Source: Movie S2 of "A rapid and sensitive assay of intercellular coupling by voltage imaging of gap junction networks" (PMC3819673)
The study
The authors inject a sinusoidal voltage command (0.5 Hz, 35 mV) into one cell through a patch pipette and image a voltage-sensitive dye, Vf2.1.Cl, to map which neighbouring cells are electrically coupled to it. The tissue is cochlear organotypic culture from 5-day-old mice (probably wild type here; the caption does not say); the cells studied are non-sensory cells of the lesser epithelial ridge.

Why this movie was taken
To test whether the method can follow a network over time while the culture is superfused with medium saturated with 100% CO2. The single panel shows processed fluorescence in false colour over a greyscale transmitted-light image. Colour reports dye signal amplitude at the stimulus frequency, computed over 4 stimulus cycles; no colour key is printed, but blue is presumably low and red high. Printed clock 0 to 76 s, about 4 s per frame; scale bar 50 µm. In the related figure CO2 starts at 25 s and stays on; the movie clock may not match exactly.

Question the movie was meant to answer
Does the size or strength of the voltage signal around the stimulated cell change over time with stimulation and CO2, and if so when and where?

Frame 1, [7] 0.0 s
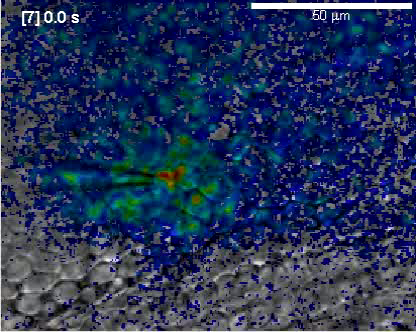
The lesser epithelial ridge is acting as an electrically coupled sheet, with a voltage imposed on one cell spreading into its neighbours. In the cochlea, such non-sensory cells are known to be joined by gap junctions built mainly from connexin 26 and connexin 30, which pass ions and small metabolites. Current entering the patched cell crosses these channels, but each neighbour receives a smaller swing because junctions have resistance and membranes leak. Vf2.1.Cl in the plasma membrane converts that swing to fluorescence, so the map shows which cells follow the 0.5 Hz command.

At the start the network is conducting: the response peaks in the cell at the pipette tip, is moderate but uneven within roughly 20 µm, and fades by about 40 µm to a weak, patchy level that hardly falls farther out. This weak signal covers most of the ridge but is sparse over the large rounded cells, so it is tied to the tissue and is probably not all noise; unequal dye loading, scattered light or real weak coupling could each shape it. Signal along the pipette shaft may not come from coupled cells.

CO2 could close these junctions by acidifying the cytoplasm, and high CO2 also closes connexin 26 junctions directly at stable pH [PMC9592558]. Because four cycles take 8 s, each map would blur faster changes.

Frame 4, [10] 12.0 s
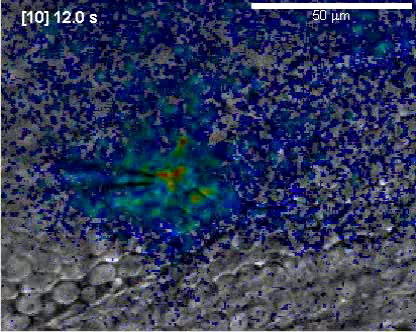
The network is losing amplitude, gently at the source and more strongly farther out. From 0 to 12 s the weak response in distant cells thins stepwise, and the area with at least a low-to-moderate response roughly halves, in cells beside the pipette and toward the large rounded cells alike. The patched cell slips by only about a tenth, so the stimulus has not failed. A spot about 10 µm away, on the side opposite the rounded cells, holds, so strong coupling persists locally.

If junctional conductance were falling, distant cells should suffer first because their signal crosses many junctions in series, but the patched cell should then swing more, not less. A rising membrane leak or a slow loss of dye signal would lower source and neighbours together and fits better. Rundown needs no CO2: in the companion recording of raw fluorescence, where no CO2 is mentioned, the response near the pipette also shrinks by about a fifth in 24 s.

CO2 may nevertheless be present already. The clock reads zero at map 7, which at 4 s per map is 24 s after map 1, so zero probably marks the 25 s onset given in the figure.

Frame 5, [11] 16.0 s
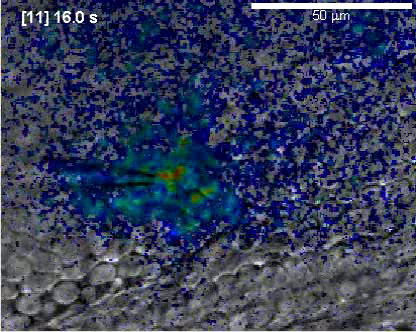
The network goes on losing amplitude, now in the periphery and in close neighbours together. Distant cells opposite the pipette and cells toward the large rounded ones drop below detection in more places, while a patch of low-to-moderate response within about 20 µm of the patched cell remains. The patched cell slips again, so the loss since 0 s includes the source, although its command is clearly still delivered.

Two strongly responding spots about 10 µm away lose amplitude, most clearly the one farther from the rounded cells. The earlier sign of strong coupling holding there therefore looks less secure, although one step could be flicker.

Closing connexin channels would shorten the distance voltage travels, but should raise the source's own swing. A parallel decline of source and neighbours fits rising membrane leak, rundown or fading dye signal better. If maps are 4 s apart but use 8 s of data, neighbouring maps overlap and may smooth an abrupt change.

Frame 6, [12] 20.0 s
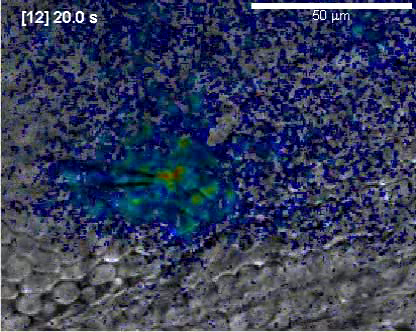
The coupled network pauses in its decline, with no clear further loss of conduction near the patched cell. That cell stays at about the same amplitude as at 16 s, and low-to-moderate response still fills roughly the same 20 µm or so around it. Inside this core the changes are mixed: of the two spots about 10 µm away, the one toward the rounded cells softens slightly while the other edges up. A general closure of connexin channels should lower all neighbours together, so this single step looks more like flicker. It does not undo the loss built up since 0 s, which included the patched cell.

The distant speckle is unchanged overall, without a moving front. A cell-sized patch about 20 µm from the pipette tip is almost free of signal beside responding cells, as in the last few maps; it may be poorly coupled or poorly loaded with dye. Strong CO2 uncoupling is not visible yet.

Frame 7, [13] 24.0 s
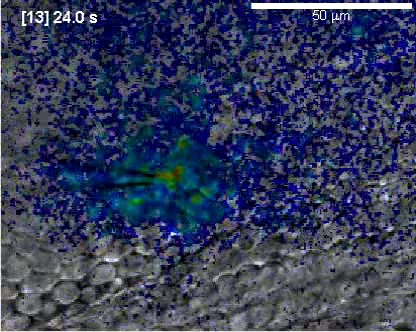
The coupled core loses a little more amplitude, while its weak outer reach stays about the same. The patched cell slips again and is now roughly a quarter below its level at 0 s; most neighbours within about 20 µm still respond, at about half their starting level. Weak signal in distant cells, especially on the side opposite the rounded cells, is marginally denser than at 20 s.

Closing connexin channels should raise the patched cell's swing and cost remote cells theirs, so this slow slide is a poor match for uncoupling. Rising membrane leak, rundown or fading dye signal could lower the whole core together. The nearly signal-free patch about 20 µm away persists beside responding cells, so it is a stable property of that spot: poor coupling, poor dye loading or damage.

Cells at the core's edge opposite the pipette and toward the rounded cells lose a little amplitude, while a spot on the pipette side rises slightly, changes small enough to be flicker. If CO2 began near clock zero it has been flowing for over 20 s, but when it reached these cells is unknown.

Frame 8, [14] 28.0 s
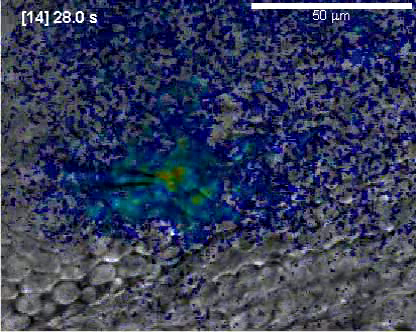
The coupled core is still conducting and its slow decline has levelled off. The patched cell follows the command at about the 24 s amplitude, roughly a quarter below the start, and neighbours within about 20 µm keep a low-to-moderate response near half their level at 0 s. Two locally strong spots soften, one beside the pipette on the side toward the rounded cells and one about 10 µm away on the opposite side, while a third spot beyond the tip holds. Cells about 25 µm out, on the side away from the pipette, gain slightly. Widespread closure of connexin channels should not spare or raise these more distant cells, so this step's changes look mostly like flicker around a low plateau.

Distant speckle is nearly unchanged. Many of the same distant spots respond in maps too far apart to share data, which random noise would not do; stable differences in dye loading or real weak coupling could.

If clock zero marks CO2 onset, the gas has flowed for nearly 30 s, yet the junctions show no clear uncoupling.

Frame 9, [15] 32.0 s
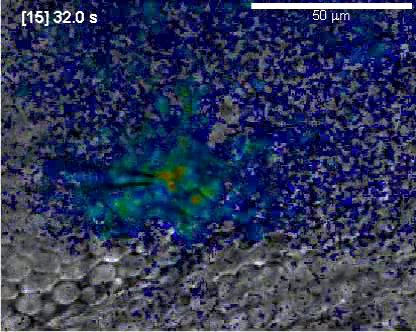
The coupled network starts to recover, carrying the command more strongly into its neighbours than at 28 s, the opposite of uncoupling. The patched cell rises slightly, while the spot about 10 µm away, past the tip toward the rounded cells, regains much of the response it had lost. Cells about 17 µm away, beside the pipette toward the rounded cells, also rise. So do cells about 20–25 µm out, both away from the rounded cells and beyond the pipette tip. Most of the core remains at or below its level at 0 s.

These gains are more coordinated than the earlier mixed flicker, so the connexin channels show no sign of net closure. With a steady source, cells could follow better if their membranes leaked less, perhaps because early acidification closes some non-junctional channels, but that is a guess.

Weak distant signal also thickens, including slightly among the poorly responding cells beyond the boundary. A shared change in sensitivity or noise, or drift from the solution change, may therefore contribute. One step cannot show that the rise will last.

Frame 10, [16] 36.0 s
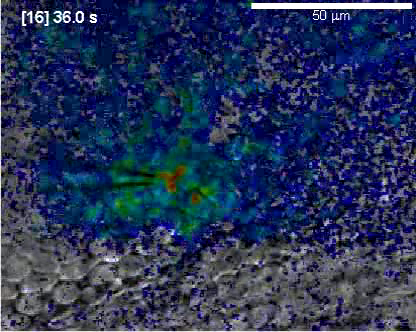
The network is still responding more strongly, bringing it back to about where it stood at 0 s, though the overlapping 8 s windows mean this map and the last are not independent. The patched cell now clearly rises too, as does the spot about 10 µm away. Moderate response strengthens in neighbours beside the pipette, and weak signal fills in among distant cells on several sides, with small patches 50 µm or more away. The area with at least a low-to-moderate response is again close to its starting size, so this is recovery of the earlier loss more than a new gain.

The joint rise of source, neighbours and remote cells argues against net uncoupling so far. Closing connexin channels could raise the patched cell's swing, and with it that of its nearest neighbours, but should cost remote cells their signal. Lower membrane leak, my earlier guess, could raise all of them. However, weak signal also thickens among the rounded cells beyond the boundary, so part of the gain is probably shared noise or drift, perhaps from the solution change, or altered dye sensitivity. The amplitude map alone cannot separate these.

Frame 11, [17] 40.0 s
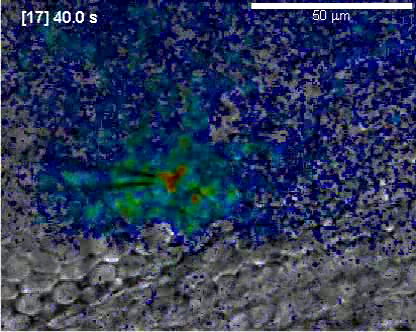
The network's core keeps its recovered response while the weak signal falls back on some sides, so CO2 still shows no general uncoupling. The patched cell holds or rises slightly, and moderate response persists in the neighbours beside the pipette toward the rounded cells. Cells about 20 µm beyond the tip gain slightly, while the strong spot about 10 µm away shrinks a little, within its usual flicker.

The loss of weak signal is directional. It nearly disappears among the rounded cells beyond the boundary and thins at 15–25 µm on that side, it thins moderately in the ridge cells farthest past the tip, and it hardly changes in the ridge opposite the boundary. A lower noise floor should thin it everywhere, so noise is not the whole story: the reach toward the rounded cells may be weakening first. Early closure of connexin channels could do that, but a signal so close to threshold is weak evidence after one step.

If CO2 began at clock zero it has flowed for about 40 s, but when it acidified these cells is unknown.

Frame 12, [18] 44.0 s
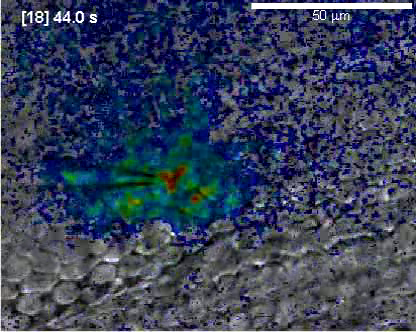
The network is now losing its outer reach while its centre strengthens, the first step here that resembles early uncoupling. The patched cell and the spot about 10 µm away hold or rise slightly, and neighbours about 14 µm away, beside the pipette toward the rounded cells, respond more strongly. Ridge cells farther out lose signal, most clearly past the tip, where the weak patches about 25 µm away mostly disappear and the sheet beyond breaks into sparse speckle.

If connexin channels were partly closing, less current would drain into the distant sheet, so the patched cell and perhaps its nearest neighbours could swing more while remote cells swing less. Lower membrane leak alone, my earlier guess, should have extended the reach instead, so it fits this step poorly.

The far speckle has come and gone before, and it thins slightly beyond the boundary too, so a lower noise floor probably contributes. Coupling within the core clearly persists.

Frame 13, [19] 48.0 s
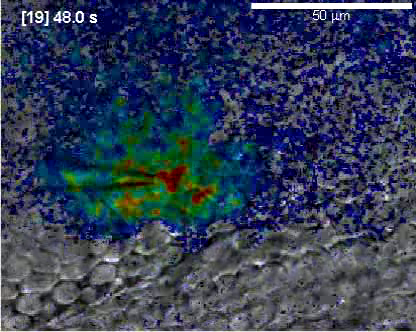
The coupled network now responds much more strongly, in the clearest step so far. The patched cell swings more, as do the cells 10–15 µm away on the rounded-cell side, and the area responding at more than half the display scale grows more than fourfold, well beyond anything at the start. Moderate response spreads to cells nearly 30 µm away on the side opposite the rounded cells, and the weak patches about 25 µm past the tip return, so the loss of reach at 44 s did not last. The poorly responding cells beyond the boundary do not gain, which argues against shared noise as the cause.

The rise probably reflects higher input resistance of the network, so less current is lost and the pipette's series resistance takes less of the command. Lower membrane leak would do this and fit the regained reach. Partial closure of connexin channels could too, because a better-driven source can lift nearby cells while remote ones fall. The remote signal is too weak to decide. Full uncoupling has not happened.

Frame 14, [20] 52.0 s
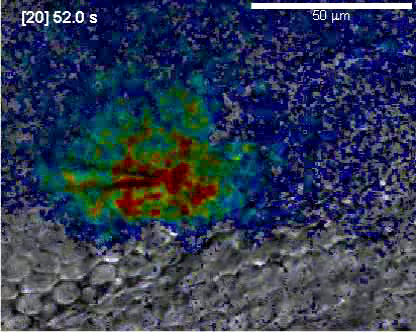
The coupled network now swings more strongly almost everywhere, continuing and enlarging the 48 s rise. The patched cell and neighbours within roughly 15 µm, on both sides of the pipette, merge into one strongly responding area. Moderate response reaches about 25 µm on the side away from the rounded cells, and weak signal extends past the tip to 35 µm or so. Cells beyond the boundary barely change, so this is not a field-wide noise rise.

Gain in both near and remote cells makes connexin closure a poor sole explanation, since closure should cost the remote cells signal. Lower membrane leak fits better: in other cells, acidification closes some potassium channels, which would let voltage travel farther. Better pipette access or higher dye sensitivity could also scale up all responding cells. The patched cell is near the top of the display scale, so I cannot tell whether its neighbours gained proportionally more. Uncoupling is still not visible.

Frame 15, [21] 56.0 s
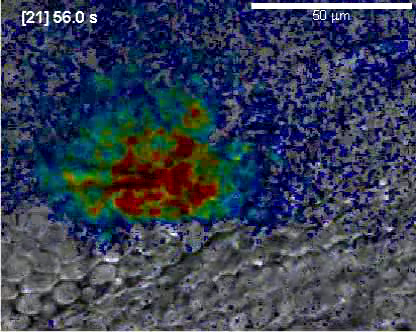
The coupled network is concentrating its response: the core swings harder while the far sheet goes quieter. Cells within about 15 µm of the patched cell fill in with near-maximal amplitude, and a small group about 20 µm away, on the side opposite the rounded cells, rises to a similar level. Moderate response still reaches about 25 µm, but past the tip, ridge cells beyond roughly 40 µm break up into sparse speckle, and distant cells opposite the boundary thin too. Toward the rounded cells the reach also retreats, with weak signal at 15–25 µm thinning even as the cells just inside it respond more strongly.

This steeper fall-off is what partial closure of connexin channels should produce: less current drains into the distant sheet, so the driven cells swing more. It weakens my 52 s preference for lower membrane leak, because the remote gain did not last. Both could be acting, however, and lower noise may contribute to the loss of the faintest signal. The strong neighbours show that coupling within the core persists, so any closure is incomplete.

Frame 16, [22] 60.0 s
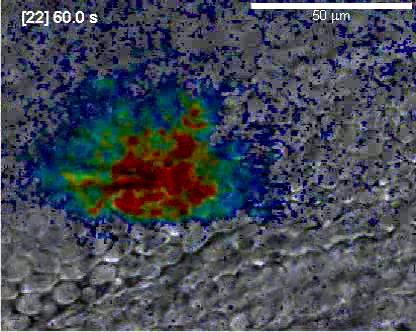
The coupled network is now a compact, strongly driven core with a sharper edge, extending the steepening seen at 56 s. The patched cell and neighbours within about 15 µm stay near the top of the scale, so any further gain there would be hidden, and the small group about 20 µm away, opposite the rounded cells, keeps its response. Weak signal beyond about 35 µm drops abruptly on all sides, most obviously past the tip.

The loss is graded with distance: ridge cells 30–40 µm away keep about two thirds of their coverage, those 40–50 µm away less than half, and those beyond 50 µm only about a quarter. A failing spread of voltage predicts that order, though a lower noise floor would also remove the faintest signal first. The continuous fringe also weakens, in the patch about 25 µm past the tip, which falls most of the way to background, and slightly at the core's outer margin away from the rounded cells; that is harder to ascribe to noise. Partial closure of connexin channels, probably by CO2, would fit a strong centre with a failing fringe. The strong neighbours show that the core remains coupled.

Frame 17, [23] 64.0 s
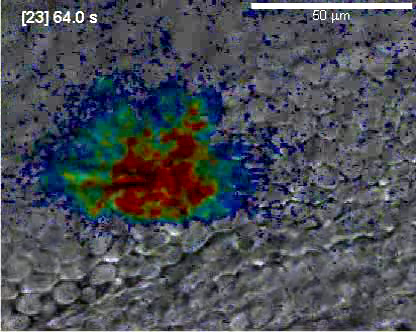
The network keeps its strongly driven core while its reach shrinks for a third successive map. Unlike the slow decline in the first 28 s, when the patched cell faded too, the centre now stays strong while the edge retreats. The patched cell and neighbours within about 10 µm barely change, though saturation would hide small gains, and the group about 20 µm away opposite the rounded cells still responds strongly. Past the tip, the continuous response retreats a few micrometres and weak signal 25–30 µm away thins. The pipette-side fringe also breaks up, but the margin opposite the rounded cells is mixed, with some patches holding.

Distant speckle collapses further, which a lower noise floor could explain. It should not, however, much lower amplitude in the continuous fringe, so some loss of conduction is likely there. Partial closure of connexin channels, probably by CO2, remains the best fit: remote cells, several junctions away, fail first. Rising membrane leak could also shorten the reach, but should weaken the core too. Near neighbours clearly remain coupled.

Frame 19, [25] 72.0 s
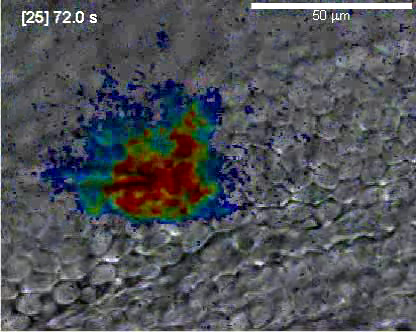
The network is uncoupling from the outside inward: the patched cell and neighbours within about 10 µm still follow the command strongly, while cells beyond lose amplitude over 8 s. Past the tip, the continuous response retreats by about 6 µm, and cells only 10–15 µm away there already weaken clearly. On the pipette side, cells about 18 µm away fall from strong to moderate, and the margin opposite the rounded cells, mixed at 64 s, now weakens too. The strong group about 20 µm away on that side shrinks only slightly, so loss is uneven between cells.

Distant speckle nearly vanishes, possibly partly from lower noise, but noise cannot explain falls in well-responding cells. If each map uses 8 s of data, these two barely overlap, so smoothing does not create the trend. Progressive closure of connexin channels by CO2, through acidification or directly, remains the best fit, with less current escaping from the core. Saturation could hide a modest change there, and rising membrane leak could contribute; CO2 is known to open connexin 26 and 30 hemichannels [PMC3821526]. The inner neighbours clearly remain coupled, so uncoupling is incomplete.

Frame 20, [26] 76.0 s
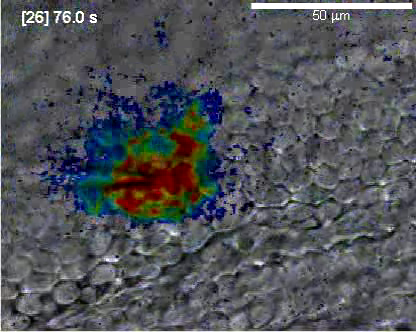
The network is still uncoupling from its edge, and the loss that had begun 10–15 µm past the tip now spreads to inner neighbours on the rounded-cell side. Cells about 10–15 µm from the patched cell there drop from strong toward moderate amplitude. Opposite the rounded cells, the strong group keeps most of its response, but its outer extension, about 25 µm away, weakens. The low-amplitude fringe also breaks up on the pipette side and past the tip.

With the patched cell still near the top of the scale, progressive connexin channel closure, probably from CO2, remains the best fit. Rising membrane leak could add to the loss, and saturation could hide a modest fall in the source. The overlapping windows also make this partly a continuation of the previous step.

Across the movie, a slow decline to 28 s and a recovery by 36–40 s gave way to a much stronger core at 48–56 s, then to shrinking reach. Many neighbours still follow the command, so uncoupling is incomplete when the movie ends, and without washout its reversibility is untested.

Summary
Non-sensory cells of the lesser epithelial ridge act as an electrically coupled sheet. Voltage imposed on one cell crosses gap junctions, in cochlea known to be mainly connexin 26 and 30, and decays as current leaks through membranes. Vf2.1.Cl reports which cells follow the command. From 0 to 28 s the response declined slowly everywhere: the patched cell lost about a quarter of its amplitude and neighbours within 20 µm about half. From 32 to 40 s it recovered to about its starting level. From 48 to 56 s the core's response rose sharply, well past the start, to near the top of the scale within about 15 µm. From 56 s distant signal failed, and from 60 to 76 s the continuous fringe retreated inward, reaching cells 10–15 µm away. The core still responded more strongly than at the start. Probably CO2 raised input resistance and then partly closed junctions, by acidification or by acting directly on connexin 26 [PMC9592558], but neither pH nor conductance was measured.

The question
Yes, the signal changes in both strength and size, so the movie answers the descriptive question clearly but its cause only partly. Strength rises near the patched cell, mainly at 48–56 s (compare 40 and 56 s). Reach then shrinks inward from the fringe at 60–76 s, most past the pipette tip and on the pipette side (compare 56 and 76 s); the area above half scale falls by about a third. This sequence fits incomplete uncoupling. The clock is zero at map 7, about 24 s into the series, so CO2 probably began near clock zero and the rise came some 45 s later. However, there is no matched control without CO2, no washout and no colour key, and saturation hides core changes. The early decline may be rundown, because the companion raw recording, with no CO2 mentioned, also loses about a fifth in 24 s. The weak distant signal repeats its pattern between non-overlapping maps and the remote ridge follows the command in that companion recording, so it is not simply noise, but a threshold or dye loading may shape it. Repeated stimulation or altered pipette access remains possible.

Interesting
1. The core strengthens before reach shrinks (40–60 s). Membrane leak may fall before junctions close, or early closure may trap current in the core. The rise is clear, its cause uncertain. Recording pipette current and series resistance with intracellular pH would help; dual-patch recording would separate junctional from membrane conductance.

2. Loss is uneven: a group about 20 µm away, opposite the rounded cells, keeps a strong response at 76 s, while cells about 15 µm past the tip fall nearly silent. A cell-sized patch close to that group responds poorly from about 16 s on, even at the peak. Some paths may have more or less CO2-sensitive junctions, or cells may differ in dye loading. I am moderately sure of the pattern. Moving the patched cell, calibrating dye per cell and staining for connexins afterwards would test this.

3. The edge toward the rounded cells draws in early: weak signal 15–25 µm away on that side thins from 40 s and is largely gone by 60 s, while the core just inside it strengthens. Weak coupling across an electrical compartment boundary may fail first, but poor dye signal there, making that response the first to fall below threshold, is equally possible. Patching a cell beyond the edge, or paired recording across it, would decide.

